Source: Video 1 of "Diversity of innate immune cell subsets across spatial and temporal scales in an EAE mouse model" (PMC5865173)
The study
The authors induce experimental autoimmune encephalomyelitis (EAE, a mouse model of multiple sclerosis) by MOG immunisation in triple-reporter Thy1-CFP//LysM-EGFP//CD11c-EYFP mice. They follow innate immune cells and axons in the spinal cord over the disease, using flow cytometry, tissue sections and two-photon imaging in live mice.

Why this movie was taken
It belongs to the live imaging of the dorsal white matter of the spinal cord through an implanted glass window, and documents immune cell behaviour around blood vessels. Single panel, pseudo-coloured and contrast enhanced. Cyan: CFP neurons (axons). Green: LysM-EGFP cells (neutrophils, monocytes). Yellow: CD11c-EYFP cells (mainly activated microglia). Monocyte-derived dendritic cells can carry both EGFP and EYFP. Red: blood vessels. The day after induction, frame interval and scale are not given in the caption or printed in the frames.

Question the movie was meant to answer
Where are the EGFP cells relative to the blood vessel, and do they move, and if so how?

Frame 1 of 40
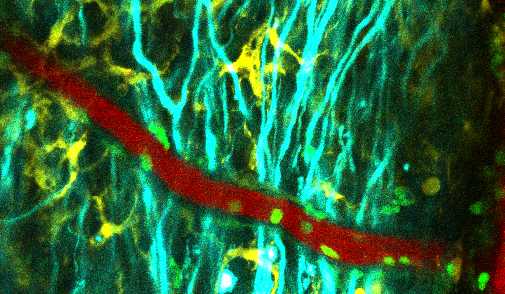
The spinal cord's dorsal white matter is inflamed here, with myeloid cells gathered along a vessel that crosses the CFP-labelled axon tracts. In healthy cord, the blood–brain barrier and low expression of adhesion molecules by the endothelium keep nearly all circulating neutrophils and monocytes out, while resident microglia survey the tissue. In EAE, myelin-reactive T cells are known to activate the endothelium and microglia, so that leukocytes roll, arrest, crawl and cross, mostly at venules; this vessel may be one, but the frame cannot show flow.

Several compact LysM-EGFP cells overlie the vessel or line its edge, consistent with leukocytes attached to the endothelium, although one optical view cannot separate lumen from wall. An elongated cell hugs the outer margin, as a perivascular or crossing cell would, and a loose cluster lies beyond the vessel, suggesting that some cells have already entered the tissue. CD11c-EYFP cells with thick bodies and branched processes sit among the axons, fitting activated microglia. Some axons look swollen or end bluntly, which could mean damage or simply fibres leaving the focal plane.

The movie will test which EGFP cells stay arrested, crawl along the wall, or migrate through the tissue.

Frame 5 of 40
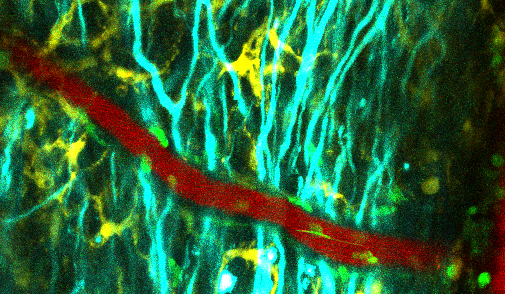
The LysM-EGFP cells now separate by how they engage the vessel. Some travel in the blood: thin EGFP streaks in the lumen in several frames are best explained by fast cells smeared during the scan, so this vessel is perfused. Brighter, compact cells appear at the wall and are gone or replaced within a frame or two, as expected if selectin-type bonds briefly slow them into rolling. That corrects my first note: several cells I read as attached were only passing. Of the dimmer cells that stay over the vessel, one beside the wall holds its place, fitting firm, probably integrin-mediated arrest. Two others creep toward the far end by half a cell diameter or slightly more, as slow crawling on the endothelium would look if they lie inside the wall.

Outside the lumen, an elongated cell on the outer margin stretches and shifts a short way along the wall, suggesting perivascular crawling, while two cells at the bend hold their places. The tissue cluster changes shape but stays local. No cell is seen crossing the wall. CD11c-EYFP cell bodies and axons remain essentially fixed.

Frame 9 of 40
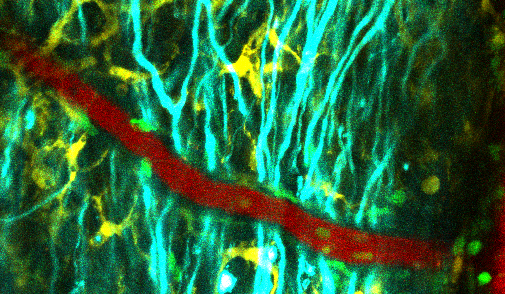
The LysM-EGFP cells outside the lumen are crawling along the vessel. One of the two bend cells that I described as holding its place now moves: it elongates along the wall, pushes out an irregular front and shifts by nearly half its own length, while its partner on the opposite side stays put. The elongated cell farther along the same margin thins and extends in the same direction. On the opposite margin, nearer the far end, a cell that lay in the tissue climbs to the vessel and stretches out along its wall. This stretch-and-follow movement fits actin-driven amoeboid migration, with the perivascular space probably acting as a track; so few cells cannot show whether a chemokine gradient sets the direction.

Inside the vessel, brief streaks and bright cells that vanish by the next frame show that traffic continues. One dim cell beside the wall keeps its position, supporting firm arrest, whereas another creeps about half a diameter farther toward the far end. EGFP cells beyond the far end rearrange, and the tissue cluster reshapes locally. No crossing is visible, and the CD11c-EYFP cell bodies and axons stay in place.

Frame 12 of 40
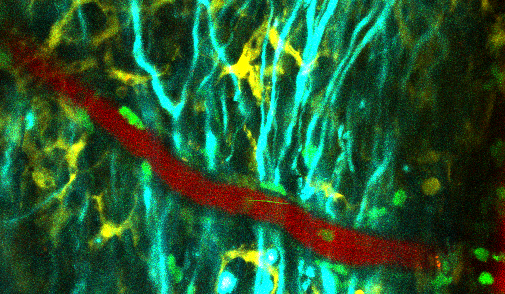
The LysM-EGFP cell at the bend keeps crawling, and its direction is now clear. Step by step over three frames it advances along the vessel, away from the far-end cluster, and its irregular front gives way to a smooth, elongated body lying flush against the wall. The cell farther along the same margin shortens as its trailing end draws in, and shifts the same way. This fits front protrusion followed by actomyosin contraction of the rear. The bend cell now overlaps the lumen's edge, but this view cannot tell whether it lies outside, within or over the wall, so crossing is not shown.

In the lumen, a burst of EGFP cells and streaks appears in one frame and is almost gone in the next. The dim cell that had held its place beside the wall is no longer seen, so it has detached or left focus. The two creeping dim cells persist and edge a little farther toward the far end, which favours slow intraluminal crawling over arrest. The cell opposite the bend stays put. One axon segment near the bend fades together with much of the field, through focal drift rather than breakage.

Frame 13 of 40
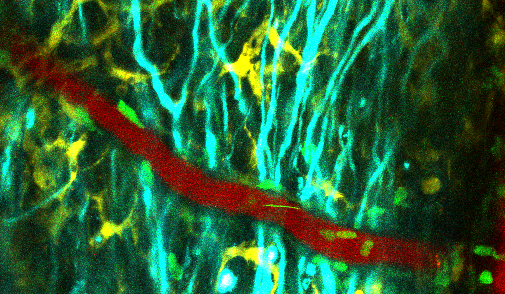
Inside the vessel, LysM-EGFP cells are again being slowed at the wall. Two compact cells, absent a frame ago, now overlie the lumen beside the dim cell that has been creeping toward the far end. They are sharp enough to have spent the scan moving slowly, whereas the thin streak at mid-vessel is probably another cell carried past at flow speed. Fast and slow cells in the same vessel suggest selective adhesion rather than stalled blood. The newcomers may be rolling or newly arrested, and only their persistence will tell. A sticky patch of activated endothelium around the crawling cell is possible, but one frame cannot show it.

The bend cell narrows into a tapered body flush with the wall and edges forward in its earlier direction. The cell farther along the margin shortens slightly at its rear, fitting continued cycles of extension and rear contraction. The cell opposite the bend remains in place, and no crossing is visible.

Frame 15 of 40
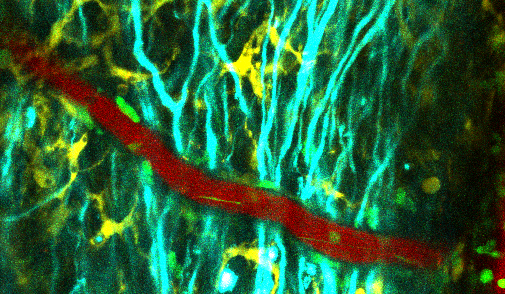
The newcomers in the lumen were only passing: the two compact LysM-EGFP cells beside the creeping dim cell are gone by the next frame, so they were probably rolling or briefly tethered. The dim cell stays attached against the flow and edges on toward the far end. Thin streaks recur while another dim cell appears within the vessel near the bend. Slowing is therefore not confined to one spot, which weakens my sticky-patch idea.

Outside the lumen, the bend cell's tapered trailing end has drawn in while its front inches forward, leaving a blunter rear. This fits rear contraction completing a crawling step. The cell opposite still holds its place. Nearer the far end on that opposite margin, a cell bent around an axon tip draws in its rear lobe while its front edges along the wall, so the former tissue cell has begun to use the vessel as a track.

Among the axons beyond the vessel, one EGFP cell stretches roughly parallel to the fibres, perhaps using them as guides, and a far-end cell becomes irregular, as if protruding. No crossing is visible, and CD11c-EYFP cell bodies remain stationary.

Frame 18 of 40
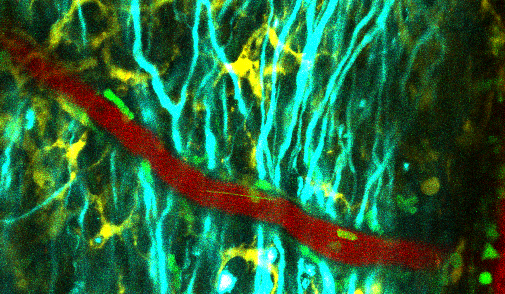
The LysM-EGFP cell that left the bend is crawling steadily along the vessel's outside. Its front advances at every step while the rear follows more slowly, so the body draws out into a thin rod. A narrow dark gap now separates its front from the labelled plasma, which favours a perivascular position over one in the lumen. The confined space beside the wall probably helps keep it straight. The cell opposite stays put, but nearer the far end on that margin the former tissue cell now lies flush with the wall as a second rod crawling the same way.

Inside the vessel, the dim cell that had crept toward the far end now turns across the lumen by about half its diameter or more, supporting intraluminal crawling. In other inflamed venules, Mac-1 supports this search for exit sites at endothelial junctions (PMC3603207). The dim mid-vessel cell persists near the wall with little movement. By contrast, the cell near the bend disappears at once, so it was only passing, and streaks and brief arrivals continue.

Far-end EGFP cells keep changing shape. No crossing is visible, and CD11c-EYFP cell bodies remain fixed.

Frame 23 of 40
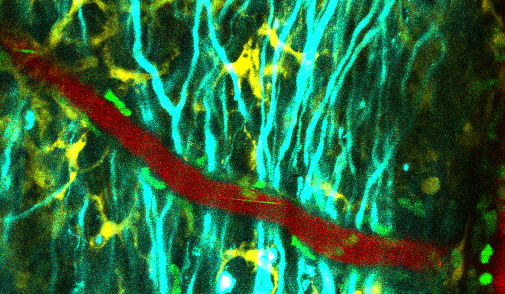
The LysM-EGFP cells outside the vessel are patrolling its wall without a shared heading. The rod-shaped cell that had been advancing steadily stalls and its front draws back slightly, while the cell opposite, long stationary, spreads along the wall the other way. The second rod on that opposite margin, nearer the far end, glides about half a body length in the first rod's earlier direction. Such pauses and opposing movements argue against one strong chemokine gradient along the vessel.

Beyond the wall, an EGFP cell stretched beside an axon draws in its rear and settles lengthwise against the vessel's outer edge. This suggests that tissue cells can also move toward the vessel, perhaps following perivascular cues.

In the lumen, one bright cell shifts only slightly over two frames and then vanishes, fitting brief tethering. Others come and go within a frame, and streaks show continuing flow. The dim crawler nearer the far end stops moving along the vessel but edges across it to the opposite wall, as if searching the endothelium, and another dim cell now lies beside it. No crossing is visible, and CD11c-EYFP cell bodies stay anchored.

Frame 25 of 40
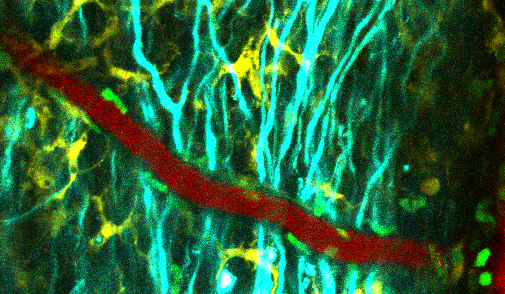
The LysM-EGFP cells along the outer wall resume crawling, still with opposing headings. The rod-shaped cell that had nearly stalled moves slightly forward in its earlier direction, with a broader front and its rear drawn in, so the stall was a pause rather than permanent arrest. The cell on the opposite margin nearer the far end keeps gliding the same way. The cell across from the bend creeps the other way as its trailing end narrows and dims, probably because it is retracting or partly leaving the focal plane. The elongated cell farther along the rod's margin, a steady crawler until now, fades from view and has probably gone deeper, while another brightens beside an axon close to the wall.

In the lumen, two sharply outlined cells appear for one frame and vanish, fitting brief rolling or tethering. The dim crawler nearer the far end reaches the opposite wall and slips back slightly, so it is still attached and moving.

EGFP cells beyond the vessel spread into irregular, lobed shapes, consistent with protrusion, although some brightening may reflect movement in depth. No crossing is visible, and CD11c-EYFP cell bodies stay anchored.

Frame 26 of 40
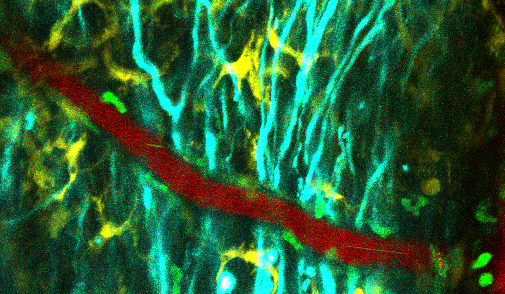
Blood flow keeps carrying LysM-EGFP cells past those already slowed at the wall. Two thin streaks cross the lumen, the longer one near the far end, fitting cells moving too fast to be imaged whole. A compact cell at the upper edge of that stretch is gone, so it was probably only rolling or tethered, while the dim crawler at the opposite wall stays close to its place. Another dim cell persists at mid-vessel. Attachment and fast transit thus coexist within a short length of vessel.

Outside, the rod-shaped cell shortens and curves as its front draws back and bends toward the vessel while its rear hardly moves, so this is a withdrawn protrusion rather than a forward step. The cell on the opposite margin nearer the far end edges farther in its usual direction. The cell across from the bend dims again, but much of the field fades with it, so a focal shift now explains this better than the retraction I suggested.

At the far end, EGFP cells remodel their lobes without clear travel. No crossing is visible.

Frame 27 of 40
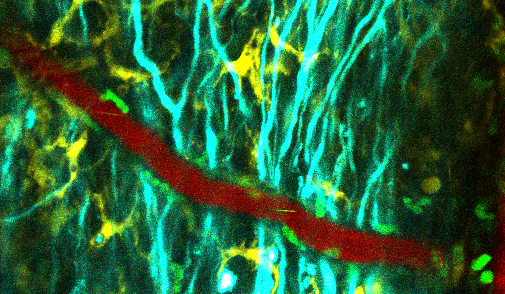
The vessel stays perfused while the LysM-EGFP cells outside it barely advance, so this interval mainly contrasts fast transit with slow crawling. Both earlier streaks are gone and two new ones lie elsewhere in the lumen, one beside the rod-shaped cell and one at mid-vessel, fitting different cells swept past. The dim cells at the mid-vessel edge and nearer the far end barely move, so both crawlers are pausing while still attached, though they lie so close to the wall that a perivascular position remains possible.

The rod-shaped cell's blunt rear stays where it was while its front puts out a faint lobe over the vessel's edge, as if probing without committing to a step. The cell across from the bend looks broader and patchier, but nearby axon segments sharpen with it, which supports a focal shift rather than spreading.

At the far end, one EGFP cell or small cluster shows more separate lobes without net travel, probably from local protrusion or a change in depth. No crossing is visible.

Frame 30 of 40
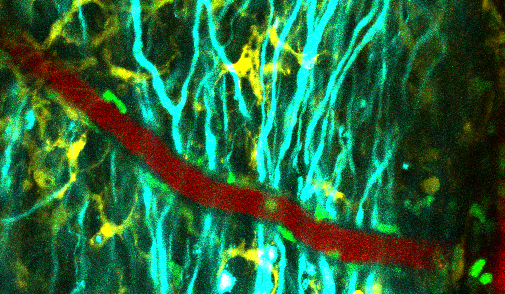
A LysM-EGFP cell inside the vessel resumes crawling. The dim mid-vessel cell moves in each frame, from the lumen's edge to overlie its middle, shifting nearly two body diameters toward the far end. Its move into the middle of the labelled plasma makes the perivascular position I left open less likely and fits slow, attached movement, probably integrin-supported. The dim cell nearer the far end still pauses at the opposite wall. A sharper cell nearby shifts slightly for one frame and then vanishes, fitting rolling or brief tethering, while streaks and a one-frame burst of cells near the far end show rapid transit.

Just outside the vessel between the bend and mid-vessel, an EGFP cell brightens over two frames. It lies ahead on the path of the elongated cell that faded from this margin, so it is possibly the same crawler returning to focus; no crossing is visible.

Farther along that margin, a cell stretched beside an axon draws its body in and condenses against the vessel, fitting rear contraction toward the wall. The cell across the lumen edges in its usual direction as its rear shortens, whereas the rod-shaped cell makes no net advance.

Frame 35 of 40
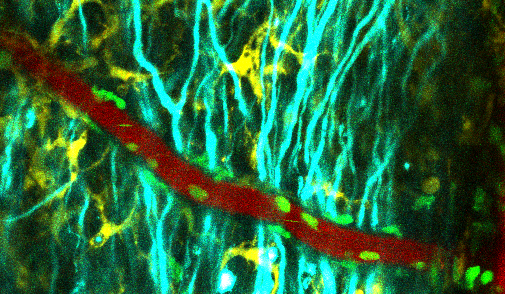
The LysM-EGFP cells outside the vessel use its wall as a track, crawling along it in both directions. The cell that had condensed against the wall beside an axon flattens over several steps and slides along the margin toward the far end. This fits a tissue cell turning into the perivascular space. The cell that had brightened nearer the bend crawls the opposite way along the same margin, as does the one across the lumen. The rod-shaped cell pushes out a thin front again while its rear follows only slightly, so its halt was another pause. Nearest the far end, a flattened cell keeps a pointed tip at the lumen's edge; a round EGFP body touches that tip inside the vessel in one frame, more likely a passing cell than a crossing.

Inside, the dim mid-vessel cell inches toward the far end, and the one nearer the far end resumes moving that way but shrinks and dims, probably leaving focus. Then several sharp cells and two streaks appear at once. One sharp cell lies over the mid-vessel crawler's last position, masking or replacing it. Earlier bursts cleared quickly, so these are probably rolling. No crossing is resolved.

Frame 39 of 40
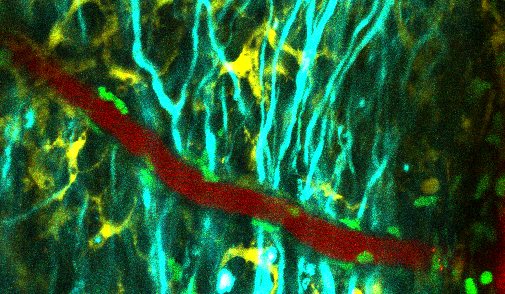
LysM-EGFP cells slowed in the last burst have mostly been swept on, leaving two dim cells that crawl inside the vessel. Most sharp cells vanish within one frame, and three later arrivals last only one, fitting rolling or brief tethering. A dim cell reappears where the mid-vessel crawler was covered, so masking is likelier than replacement. It inches toward the far end, then fades as the whole field dims. The other dim cell abruptly enlarges and brightens almost in place, by returning to focus or by being replaced, then advances about one body diameter the same way, consistent with integrin-supported crawling with the flow, although flow direction remains unproven.

Outside, crawling still runs both ways. The former tissue cell slides farther toward the far end and tapers, while the cell across the lumen lengthens and travels the opposite way. The cell on the mid-vessel margin also keeps crawling away from the far end, past an axon toward the bend. The rod-shaped cell's front draws back slightly, fitting renewed contraction. Nearest the far end, the cell with the pointed tip grows smaller. At the far end, a lobed cell becomes a smooth oval. No crossing is visible, and CD11c-EYFP cell bodies remain fixed.

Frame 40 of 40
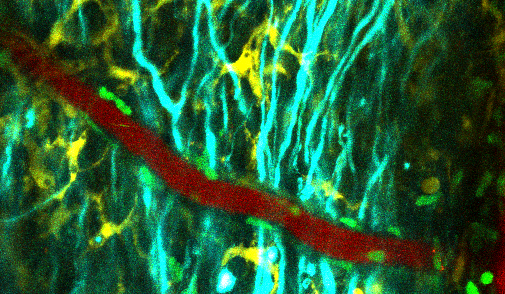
LysM-EGFP cells end the movie as they behaved through most of it, swept past in the blood or moving slowly along the vessel wall. One thin new streak in the lumen beside the rod-shaped cell fits a cell carried by fast flow. The dim cell nearer the far end moves by most of a body length in its usual direction, supporting attached intraluminal crawling. A dim mid-vessel cell hardly shifts.

Outside, the cell across the lumen again edges away from the far end. The rod-shaped cell thins and lengthens slightly without advancing its front, while the former tissue cell becomes slightly more compact, fitting protrusion and contraction out of step between cells.

Over the whole movie, EGFP cells occupy the lumen, outer wall and nearby tissue. The two dim lumenal tracks both run toward the far end with pauses, each covering about five cell diameters, whereas cells on the outer wall head both ways. No crossing was resolved, so entry through this segment remains unproven. CD11c-EYFP cell bodies stay fixed, as expected of resident microglia.

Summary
In this EAE spinal cord, LysM-EGFP myeloid cells use one vessel in two ways: blood carries them through its lumen, and its wall serves as a crawling track on both faces. Throughout, thin streaks mark fast cells, while compact cells that vanish within a frame or two fit rolling or brief tethering. One dim cell stayed put for about ten frames and was then lost. Two dim tracks over the lumen run toward the far end from the first frames to the last, each covering about five cell diameters with a long pause in mid-movie, probably by integrin-supported crawling. The far-end track may include a change of cell at frame 37.

Outside, movement was amoeboid and intermittent. The bend cell crawled about one and a half body lengths, nearly all between frames 6 and 20, became rod-shaped, then alternately paused, contracted and extended. On the opposite margin, a cell left the tissue, reached the wall by frame 8 and crawled about three body lengths away from the far end. A cell beside an axon condensed against the wall by frame 30, then slid toward the far end. CD11c-EYFP cell bodies and axons stayed in place, as expected of resident microglia and fixed tissue. Real times cannot be given without the frame interval.

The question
The movie answers this partly. EGFP cells lie within the vessel, along its outer margin and in nearby tissue, and most move. Frames 13, 23 and 40 show fast lumenal streaks; frames 1–18 and 27–40 show slow crawling over the lumen. Frames 6–20 show the bend cell travelling along the wall, and frames 8–40 show the opposite-margin cell doing so. The cell across from the bend mostly stays local, spreading and drawing back. Perivascular and tissue movement is clear. The crawlers over the vessel lower the plasma signal where they lie, which favours the lumen, but one optical view cannot exclude the wall. No crossing was resolved, and speeds cannot be calculated.

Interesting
1. Perivascular and lumenal crawling may be guided differently. Outside, the two longest travellers moved away from the far end and others toward it, whereas both lumenal tracks ran toward it. Shear might bias only the latter, although in EAE cord about 20–35% of crawling CX3CR1-GFP monocytes go against the blood (PMC5332504). Confidence is low with so few cells; three-dimensional tracking across vessels, with integrin or chemokine-receptor blockade, would test this.

2. Flow may run toward the far end. More than thirty streaks all tilt in a way that fits this if scanning ran from top to bottom; the reverse scan would imply the opposite. Confidence is moderate at best. Acquisition metadata and line scans of red-cell shadows would settle it and show whether lumenal cells crawl with the flow.

3. Infiltrated cells may return to the perivascular space, and perhaps to the blood. Cells moved from the tissue to the wall (frames 3–8, 18–23 and 25–30), and the one nearest the far end then kept a pointed tip at the lumen's edge, touched a round lumenal body in frame 32, and grew smaller. In LPS-inflamed brain, LysM-GFP neutrophils approach vessels, move along them and re-enter the blood (PMC7753044). Confidence in the movement is moderate, but low for a return, because origins are unseen and depth is unresolved. Photoconverting tissue cells while labelling basement membranes would test it.

